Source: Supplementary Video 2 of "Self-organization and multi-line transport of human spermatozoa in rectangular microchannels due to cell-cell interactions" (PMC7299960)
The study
The authors put human sperm from healthy donors into a microfluidic device in which straight rectangular channels (5 mm long, 60 µm wide, 100 µm high) join two chambers, and track how the cells swim at different cell concentrations. Inlets are sealed, so there is no imposed flow; motile cells enter from both ends.

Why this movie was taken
It shows the raw view used for tracking, at the middle of the channels. Inverted brightfield, 20x objective, no fluorescent label. Four channels run horizontally; judging by their width, they are the smooth grey bands with dark edges. Focus is just above the bottom wall: cells on that wall look dark, cells above focus look bright. The paper does not identify the bright marks in the wider bands between channels. 50 frames per second (0.02 s per frame), printed clock 0.00 to 3.98 s, scale bar 100 µm. The cell concentration in this movie is not stated.

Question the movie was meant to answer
Where across the channel width do the cells swim, and in which directions?

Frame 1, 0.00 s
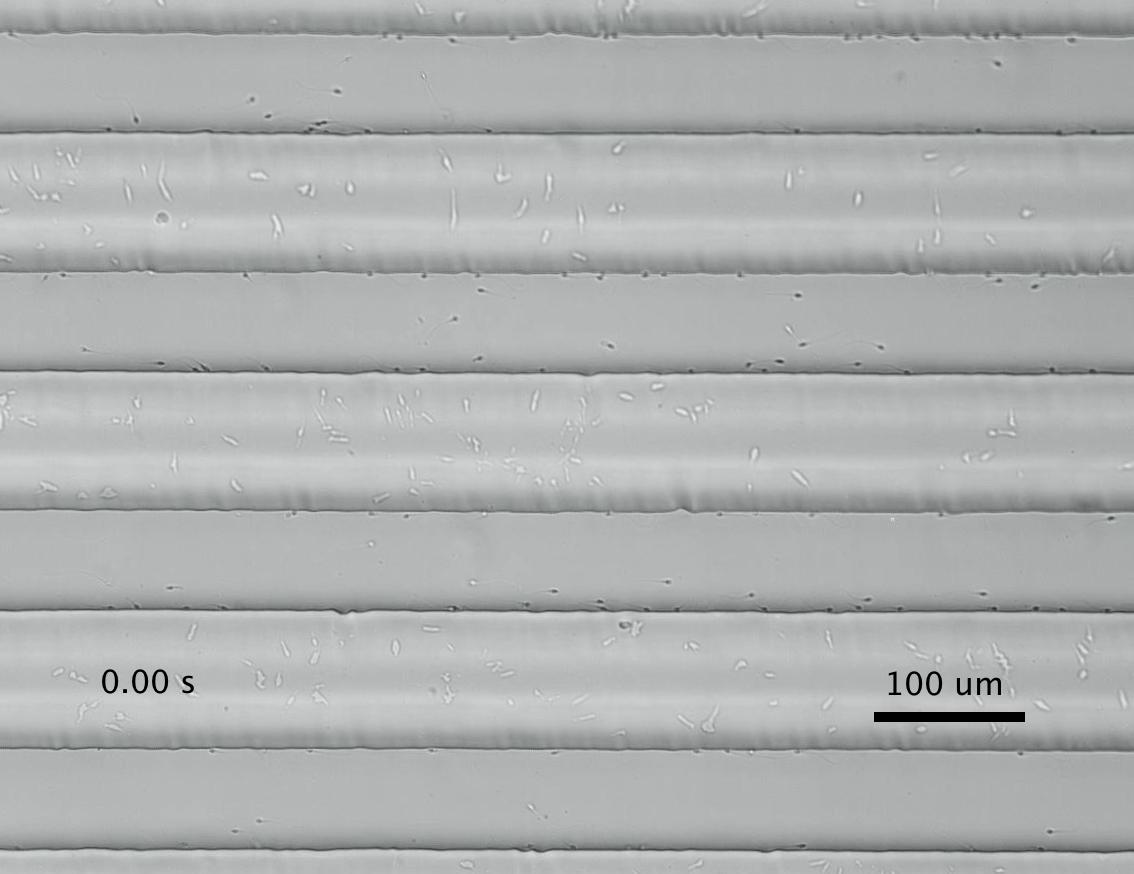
Each human sperm is a self-propelled cell: a head about 5 µm long carrying the paternal DNA, a mitochondria-packed midpiece, and a flagellum about 50 µm long, whose dynein motors slide microtubules to drive a travelling bend. At this scale viscosity dominates, so a cell advances only while its tail beats. In other work, sperm that meet a surface tend to stay there, because the beat sweeps a wider envelope than the head and tips the cell toward the wall, with hydrodynamic interactions probably helping. Where two walls meet, a cell can be held along the corner. With no imposed flow and entry from both ends, the experiment asks whether cells sort themselves across the channel, and which way they travel.

Already at 0.00 s the sperm are unevenly spread: most dark heads sit on or beside the side walls, at the focal level of the floor and so probably in the bottom corners, while the mid-width holds only scattered cells. A few bright heads are swimming higher up. Where flagella are resolved, heads away from the walls point in opposing directions along the channel, consistent with two-way traffic, though one frame cannot show motion. The marks between channels remain unidentified, so I leave them out of the count.

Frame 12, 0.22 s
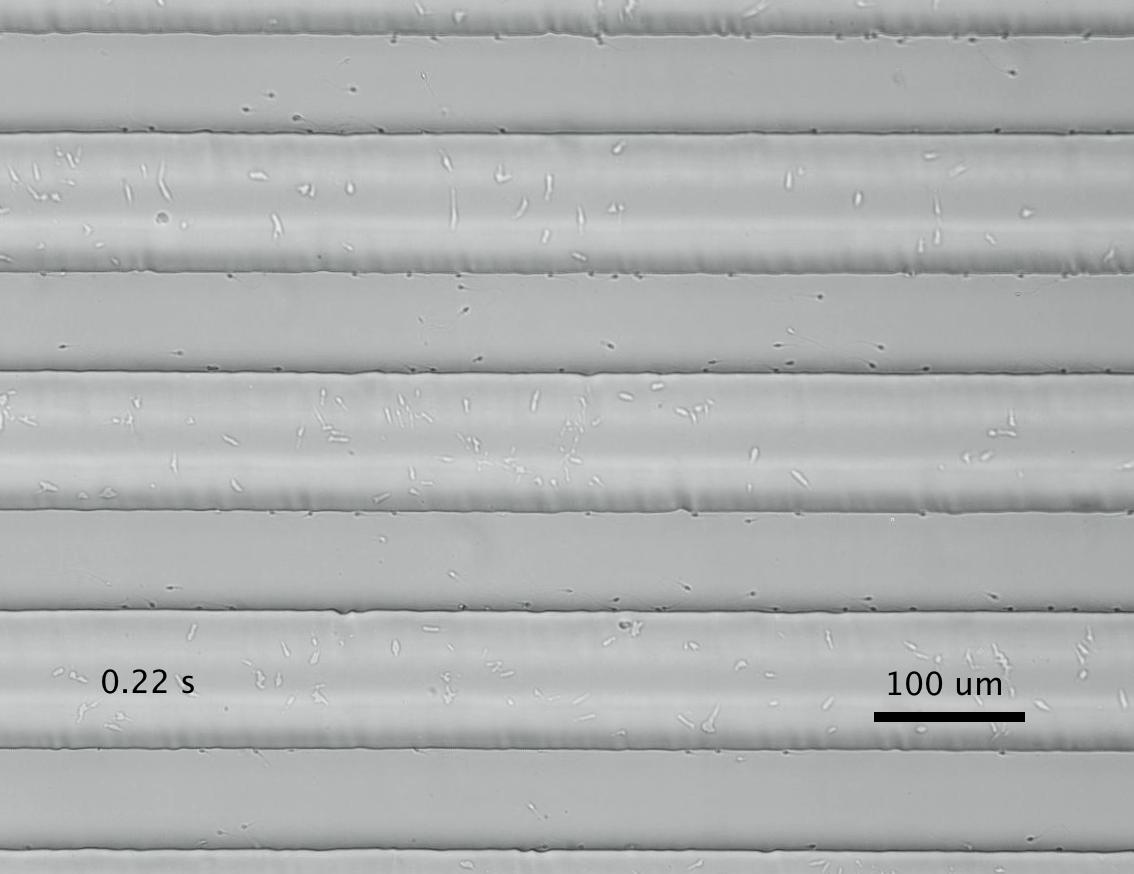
The sperm are swimming actively, and their traffic along the walls already looks sorted. Most trackable heads on the lower walls advance rightward, at roughly 45 µm/s in the third channel. On the upper walls of the lower three channels, many go leftward, about 35 µm/s for one in the bottom channel. Both groups therefore keep the wall on their right as viewed, a hint of handedness that needs longer tracks. A chiral flagellar beat near the floor could bias steering this way, but that is a guess.

Away from the walls, cells cover about 10–17 µm in both directions (about 50–75 µm/s), confirming two-way traffic. One leftward swimmer in the bottom channel closes on its lower wall, so the sorting is not strict there.

Opposing movement beside stationary heads argues against bulk drift: each advancing cell is probably driven by its own flagellum, through several beats at typical human frequencies. The marks between channels hold position, so they are not free swimmers.

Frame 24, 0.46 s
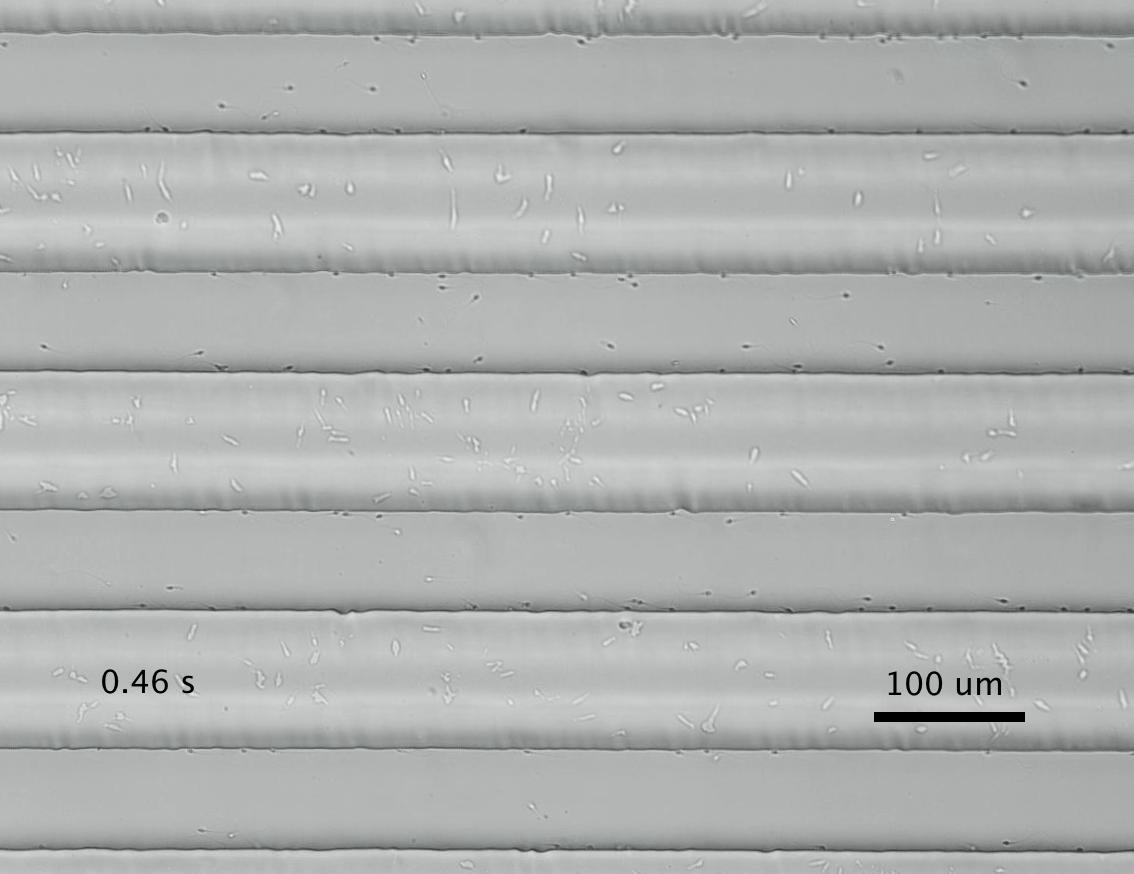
The same two-lane traffic persists, so the wall sorting now rests on longer tracks. On lower walls, sperm in the second and third channels advance rightward at roughly 40–50 µm/s. On upper walls, cells go leftward, including two side by side in the second channel that each cover about 10–12 µm. One lies against the wall and the other a few micrometres inside it. Their matched pace could reflect hydrodynamic coupling, but similar beating alone would explain it.

Traffic away from the walls stays mixed: in the top channel one cell swims leftward at about 65 µm/s while two go rightward at 50–60 µm/s. In the second channel, a rightward cell with its tail trailing angles toward the upper wall, against that wall's leftward traffic. Whether it turns, joins or leaves would test the handedness.

Some heads beside the walls barely advance, probably weakly motile or stuck to the surface. No cell visibly switches lanes.

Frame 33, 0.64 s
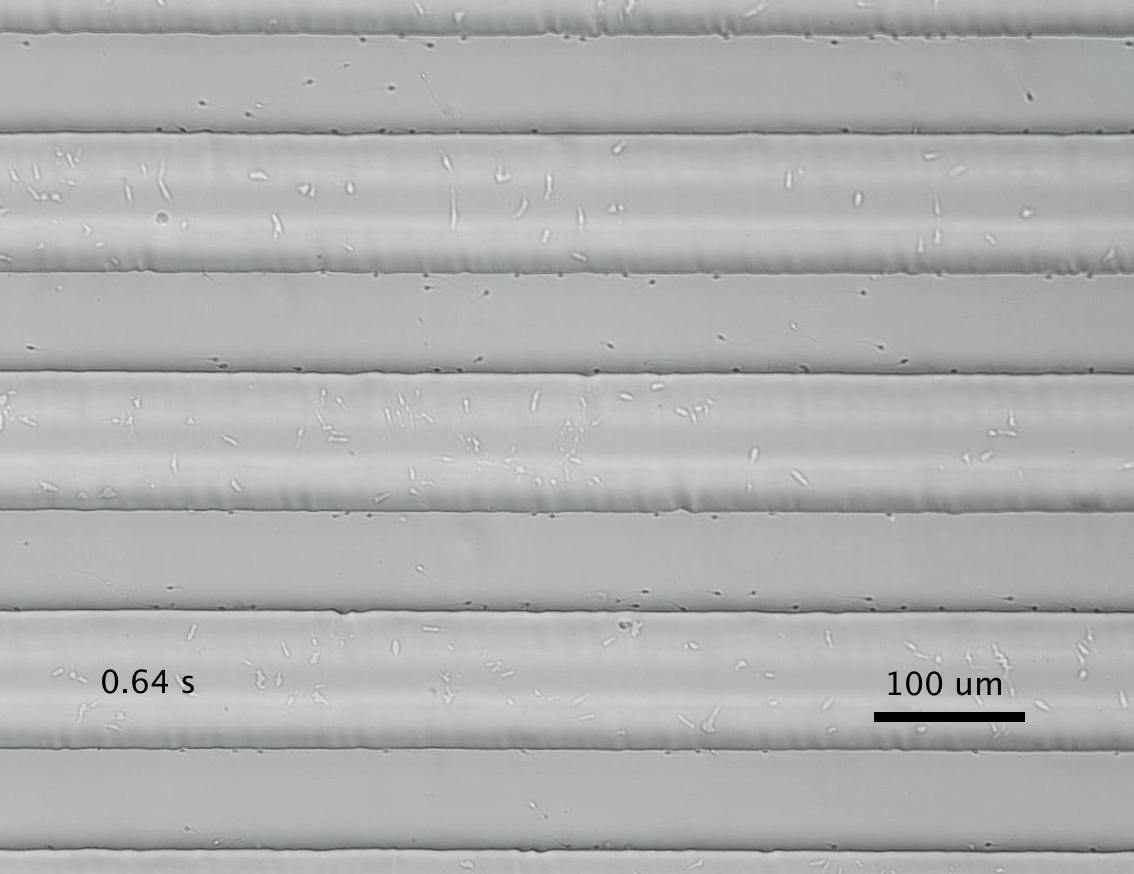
The sperm keep the same wall sorting, and cells are now heading from the interior toward the walls. In the top channel, a rightward swimmer steers obliquely, covering about 10 µm, mostly toward the lower wall. Its heading is compatible with that wall's rightward lane, but it has yet to arrive. The test cell in the second channel keeps angling toward the upper wall at about 35–45 µm/s and also has not arrived, so the handedness is neither supported nor broken.

On the second channel's lower wall, a rightward cell a few micrometres inside gains on one against the wall, roughly 50 versus 25 µm/s. The slower cell may lose speed to wall drag or simply beat more weakly. The side-by-side leftward pair on the upper wall stays together.

Lane mates thus need not share a pace. Some heads near the walls still barely move, and interior traffic remains two-way, about 65–75 µm/s in the top channel.

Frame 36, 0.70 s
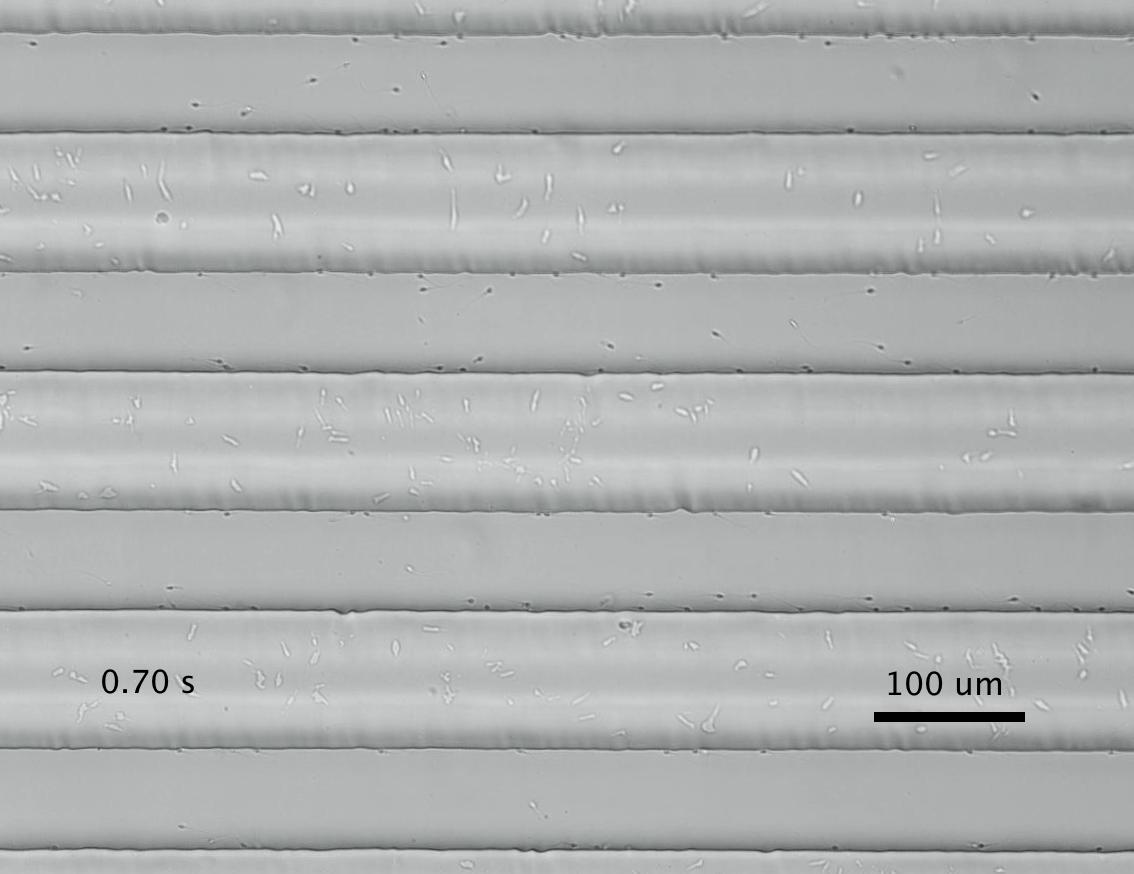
The sperm keep their two-lane wall traffic, and these 0.06 s span only about one flagellar beat at typical human frequencies, so side-to-side head swing makes short-step speeds approximate. The side-by-side leftward pair on the second channel's upper wall advances another 2–4 µm together. The nearby test cell still angles rightward toward that wall, about 2–3 µm further, but remains roughly 10 µm away, leaving the handedness untested.

A bright cell above the focal plane in the third channel's interior travels leftward about 7 µm, nominally over 100 µm/s. Its average since the start is only about 55–60 µm/s, so this jump probably reflects one forward swing of the head and not a faster swimmer.

In the top channel, the oblique swimmer continues rightward and toward the lower wall, still about 15 µm short of it. Its head axis swings between steep and shallow from beat to beat while the cell's overall course holds, so a heading read from one step says little about steering.

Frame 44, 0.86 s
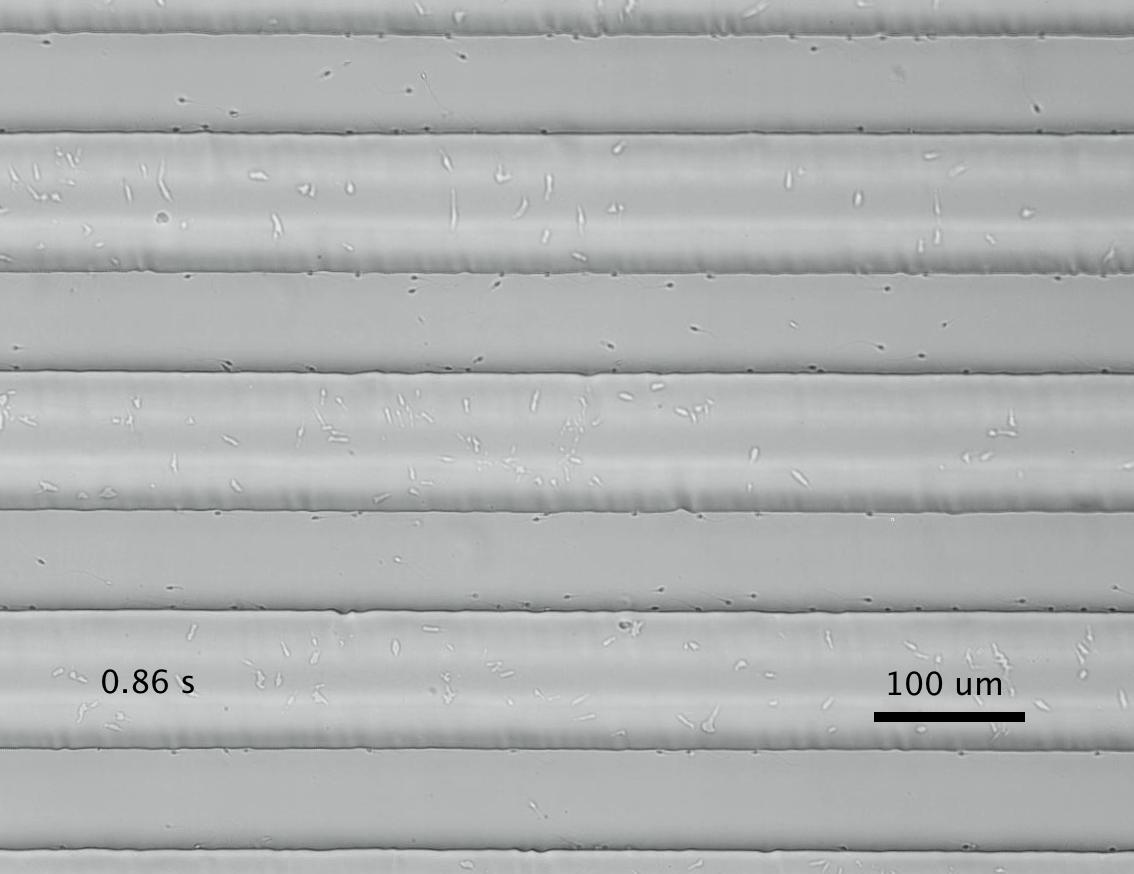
The sperm keep their wall lanes while individual cells exchange with the interior, so wall occupancy looks dynamic. In the top channel, a rightward cell that had run along the upper wall, against that wall's mainly leftward traffic, leaves it: its head moves from about 4 to 12 µm inside the wall, with its tail trailing wallward. Walls therefore hold cells only loosely, and this wrong-way cell is one that gets away. A beat that tips the head inward, or a slight rightward steering, could release it.

In the second channel, the leftward pair at the upper wall stays together at about 40–50 µm/s, the inner cell drifting slightly farther in. The test cell, angling rightward, is now about 6–7 µm from that wall, so the handedness remains untested.

The top channel's oblique swimmer keeps its course toward the lower wall, covering about 7–8 µm at roughly 50 µm/s and now nearly perpendicular to it. The third channel's bright cell averages about 55 µm/s, like other interior swimmers.

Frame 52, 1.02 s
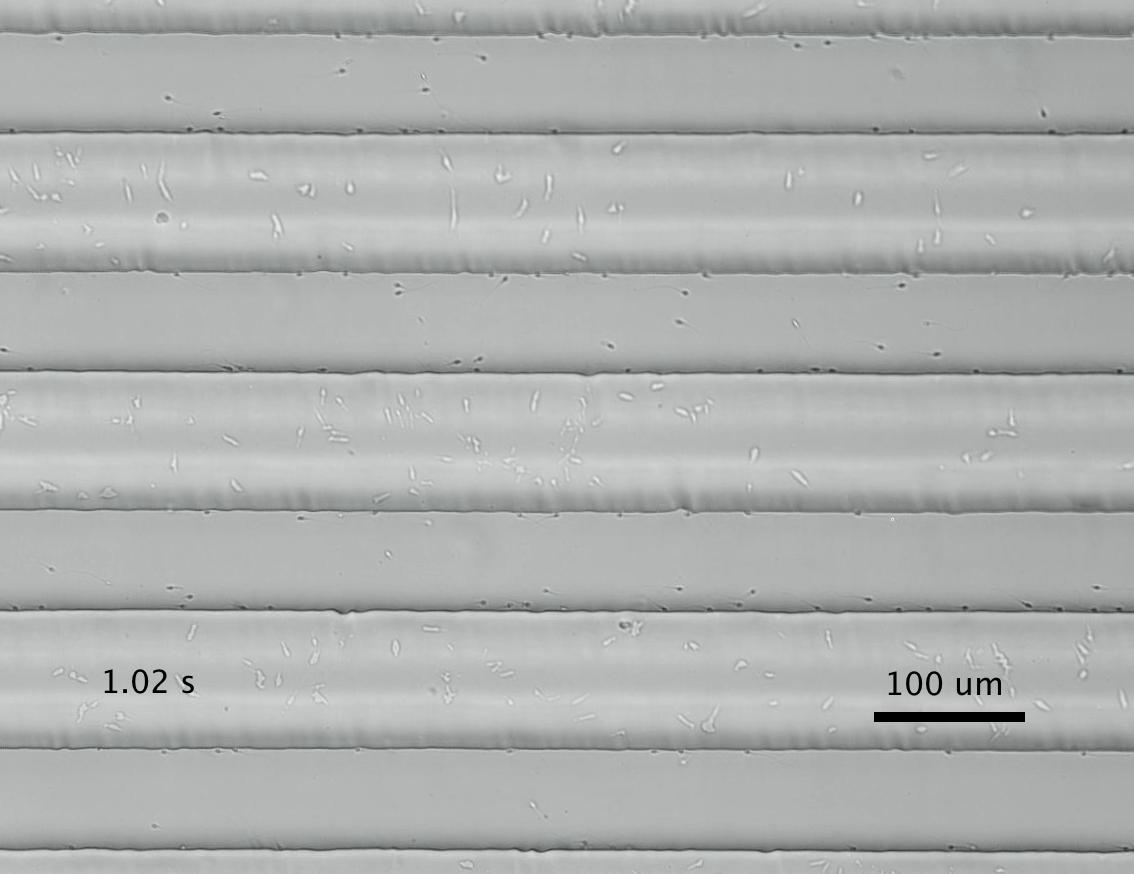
The sperm keep their wall lanes, but cells just inside a wall follow that rule only loosely. Wall-hugging cells fit it: one on the third channel's upper wall covers about 10 µm leftward (roughly 60 µm/s), one on the bottom channel's upper wall goes leftward at about 40 µm/s, and one on the third channel's lower wall goes rightward at a similar pace.

In the second channel, the test cell is about 5 µm from the upper wall yet still advances rightward, against the lane. Two cells farther along also swim rightward within about 15 µm of that wall, one angling inward. Handedness may therefore need close contact with both wall and floor, or may be only a bias.

The top channel's wall-leaver, now about 15 µm inside the upper wall, runs rightward mainly along the channel at roughly 85 µm/s. It has not gone back, so its departure stands. In the third channel, an interior cell steers obliquely right toward the lower wall, another possible recruit, while the bright cell continues leftward at about 50 µm/s.

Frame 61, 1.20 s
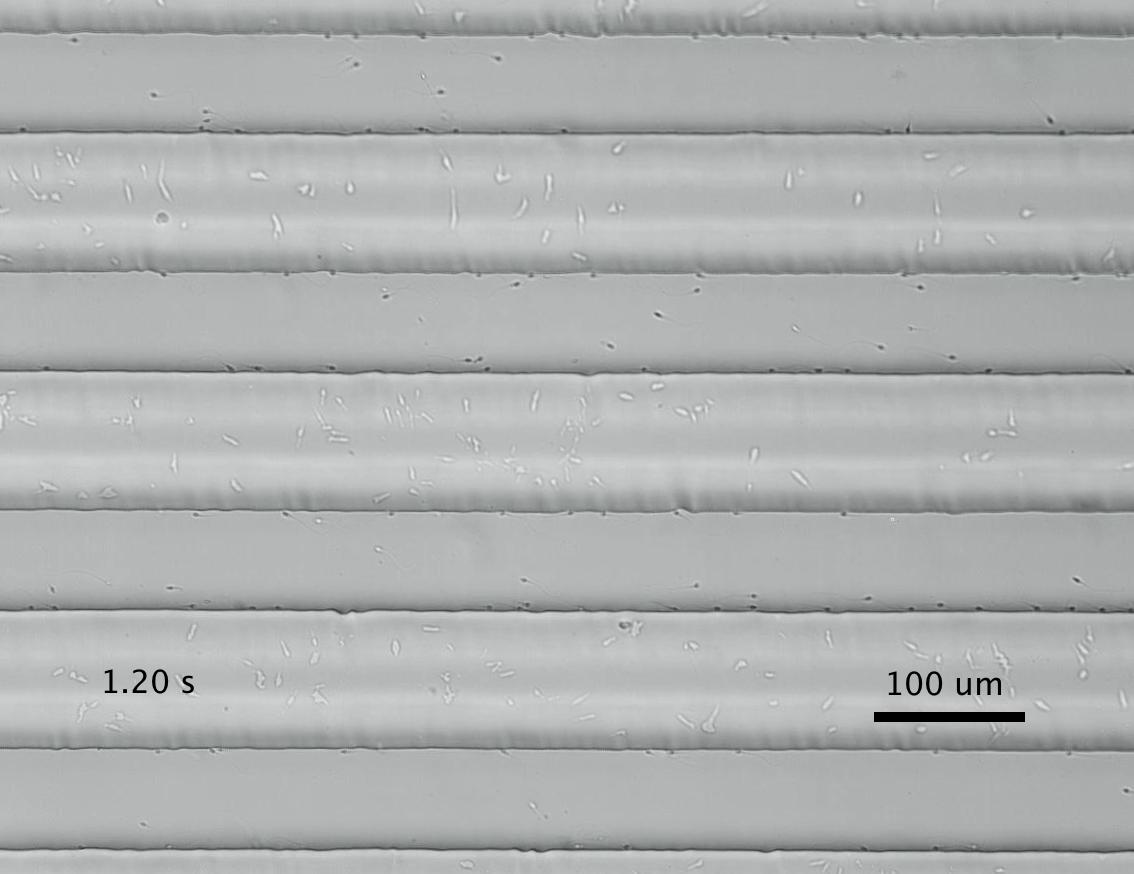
The sperm keep separating into orderly wall traffic and mixed interior traffic, and nearness to a wall still does not dictate direction. On the third channel's upper wall, a hugging cell covers about 11 µm leftward (roughly 60 µm/s). In the second channel the test cell now runs rightward almost parallel to its upper wall, still several micrometres inside and against that lane. This weakens a strict rule but not one requiring contact.

Nearby, two leftward cells swim with heads almost touching and angle a few micrometres inward; one then brightens, probably rising off the focal plane. An interior cell goes leftward at about 85 µm/s. Possible recruits approach the lower walls of the top and third channels obliquely, both heading rightward, so their approach may already set their lane direction without chiral steering.

Near the third channel's lower wall, one cell advances about 10 µm while its neighbour stays put, probably attached or weakly motile. The bright cell keeps going left at about 50 µm/s.

